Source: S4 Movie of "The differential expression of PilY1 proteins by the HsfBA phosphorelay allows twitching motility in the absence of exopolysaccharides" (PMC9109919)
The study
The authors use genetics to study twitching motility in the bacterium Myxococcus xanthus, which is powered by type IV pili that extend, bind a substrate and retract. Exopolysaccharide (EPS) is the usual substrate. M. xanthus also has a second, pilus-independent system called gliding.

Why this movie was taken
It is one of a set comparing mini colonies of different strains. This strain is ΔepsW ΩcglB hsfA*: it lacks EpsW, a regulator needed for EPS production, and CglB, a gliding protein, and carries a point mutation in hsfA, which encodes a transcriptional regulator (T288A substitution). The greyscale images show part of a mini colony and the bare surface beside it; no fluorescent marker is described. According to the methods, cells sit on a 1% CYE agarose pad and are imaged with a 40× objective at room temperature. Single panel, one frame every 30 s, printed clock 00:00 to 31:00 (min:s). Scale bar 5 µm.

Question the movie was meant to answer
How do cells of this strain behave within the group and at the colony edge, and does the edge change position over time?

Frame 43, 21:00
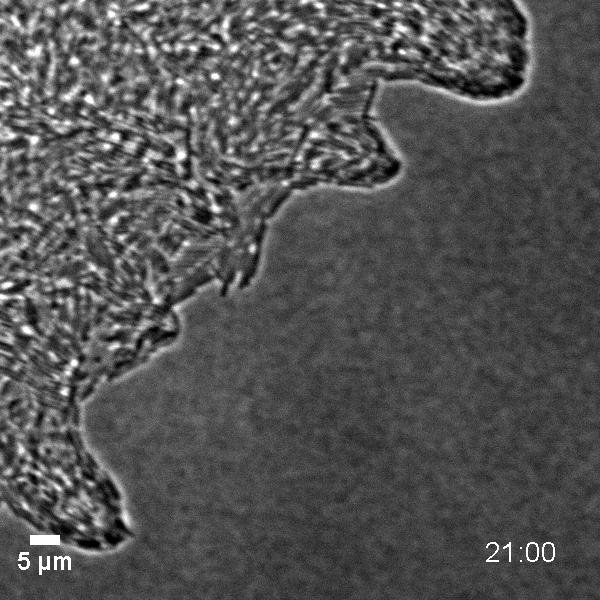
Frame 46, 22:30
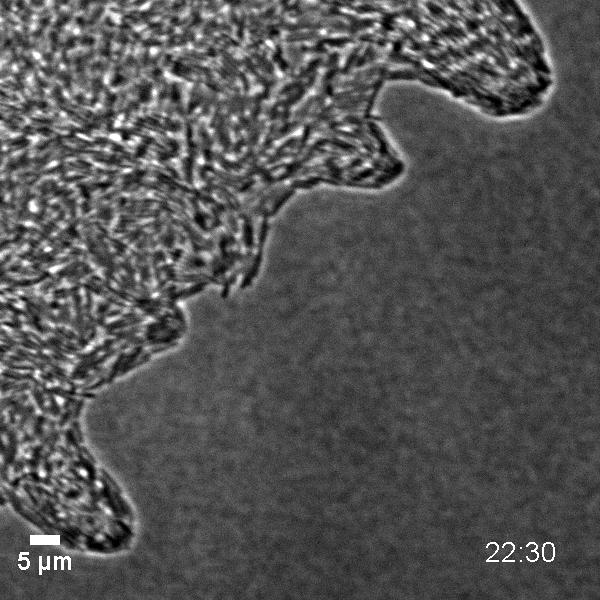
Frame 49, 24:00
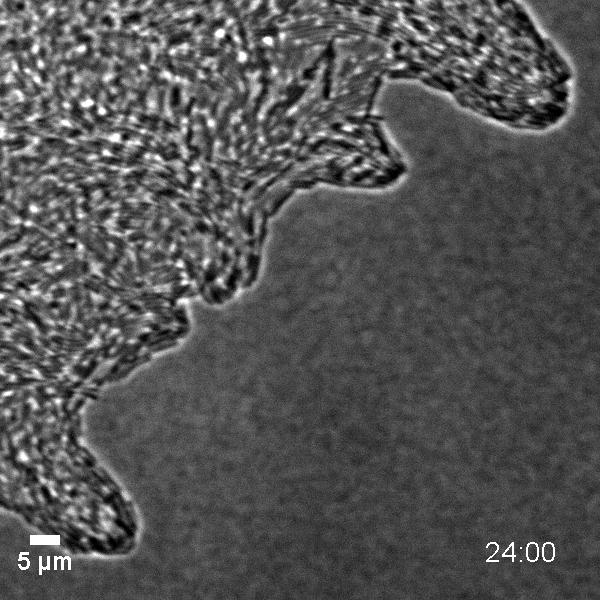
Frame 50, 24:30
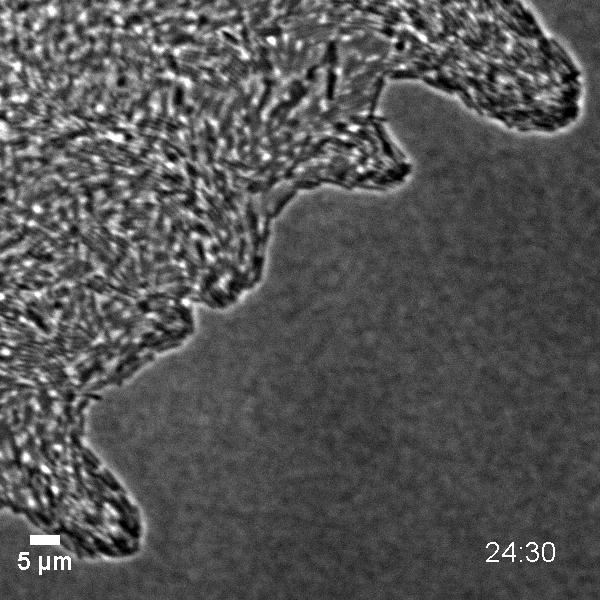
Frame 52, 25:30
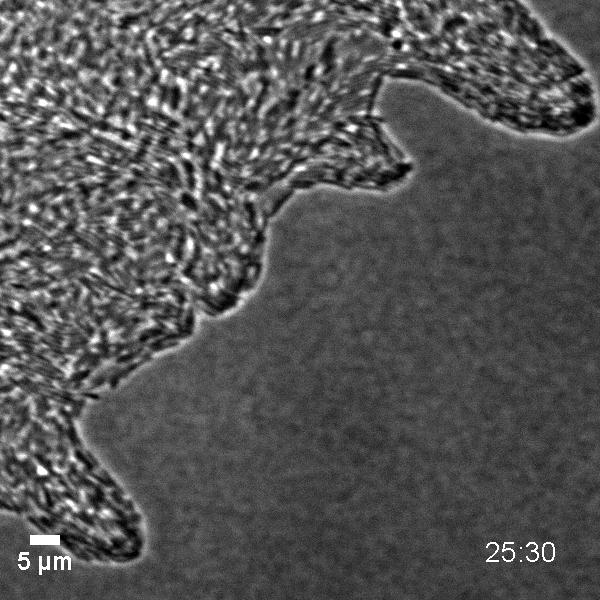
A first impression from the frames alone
The edge seems to start moving only when the crowded layer overruns the flat raft and reaches the border. Seen: for about 20 min the notch is a thin, orderly raft with anchored outward-pointing rods and little advance. Between about 21:00 and 22:30 crowded rods replace or cover the raft from behind. By 23:00-23:30 a dense pack sits at the border, and the edge then advances, merges with its neighbour and is still moving at the end. Inference: edge speed may be set by an internal front, the border between the thick and thin layers, and not by any property of the margin cells. Overlapping neighbours could supply pilus substrate, or extra layers could supply pressure. This gives a testable switch-like rule: a thin margin stays still and a thick margin spreads.

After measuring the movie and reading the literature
One colony notch spreads after cells overrun it
At one notch of this bacterial colony a mostly still, flat sheet of cells was overrun by a busy crowd from behind and the border then began to spread within about two and a half minutes, but neighbouring stretches reached by the same crowd did not move, so this is a local sequence and not a general rule.

In this EPS-poor hsfA* colony most of the border creeps while a few lobes advance. The notch midway along it is edged by a flat, side-by-side raft whose rods are largely fixed streaks in the kymograph, apart from a busy spell around frames 23-32. The central border moves at 0.00-0.07 um/min through frame 41. It is not wholly still: rods slide out around frames 27-32, and at u=-68 the border jumps 2.3 um in frames 36-38, before any pack arrives nearby.

From frame 43 dark, fast-changing cells come from behind. Change in the raft rises from about 10 grey levels to 43 by frame 47. Static rod tips remain visible until frame 46, then a bulge stands in their place. Speed reaches about 2 um/min and the notch gains 13 um. A smaller raft nearby seems to do the same at frames 37-39, by eye. Drift shows no step at the event. The sequence is real.

The rule proposed from it fails. Of 11 testable neighbouring arrivals, 7 were followed by advance within 2.5 min, one was preceded by it by a frame, one waited 5 min and two gave none in 7 min. These sites belong to one or two events. Some crowded margins farther up stay slow. In the pilY1.1* movie small, mostly flat groups advance. The parent's crowded interior gains almost no area, so crowding without productive pili does not push the border.

Edge speed rises with texture behind it in hsfA*, hsfB* and pilW1* (rho 0.37, 0.30, 0.47), weakly in pilY1.1* (0.15) and not in the parent (0.05). Points are not independent, dense edges could be a result of moving, and 9-36% of points in the lowest texture fifth move fast in the four suppressors. None of 5 other movies gives a clean repeat.

My reading, for this notch only, is that an outward-directed pack triggers the start (55%). Overlying, cause, direction and pilus pulling on neighbours are all untested; one focal plane cannot separate overrun from in-plane replacement.

In the passages and two figures I saw, the source paper reports restored motility and whole-colony spreading. Its suggestion that PilY1.3 may bind cell-surface proteins would suit cells as substrate. Layer formation by influx is known in M. xanthus; in P. aeruginosa a thick edge goes with slower expansion. What is left is a timed local sequence of modest interest.

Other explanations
1. In-plane replacement or turning of raft cells, not overlying (30%): static rods stay visible near incoming dark cells until frame 46, then vanish at 47-48, so both readings remain open. 2. Merging of two sideways fronts: creep from u about -40 and -140 converges on the notch near 22 min, so filling of a concave gap may contribute (30%, not exclusive). 3. Common cause: a flow or reversal bias in the pack makes both the activity and the advance (25%, not testable here). 4. Passive pressure from growth or extra layers (10%): against it, flanks next to the dense layer do not move, and the parent's crowded interior gains almost no area, 1843 to 1860 um2. 5. Wetting or capillary spreading (15%): bright halo, untested. 6. Focus or drift artefact (<3%): local onset and 13 um displacement. Figures are chances of contributing and do not sum to one.

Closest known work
Nearest opened: PMC11754464 (passages). M. xanthus second layers form by cell influx around +1/2 defects in monolayers. Same: local influx makes layers. Differs: layer birth inside a monolayer, no timing against a moving border. PMC11868832 (passages): in P. aeruginosa wild-type fronts are one layer and the thick pilU edge slows expansion; same subject, opposite association. PMC11752065 (opened, no match for layer or edge terms). Not opened, search openings only: PMC3016331, EPS-independent social motility in M. xanthus; PMC2230681, swarm model based on cell contacts. Left as new: the timing of border advance against an arriving pack at one notch.

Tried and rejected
Texture alone as a layer count: noisy and confounded by focus and orientation, so activity was added. Speed of the internal front: crossing takes only a few frames, not resolved at 30 s. A universal switch: rejected. Texture-speed correlation as proof of cause: rejected, since density could result from moving. S6 as a repeat: its margin was already crowded for many frames before bulging around frames 26-32. S3 as a repeat: its border was already dense and moving when the movie began.

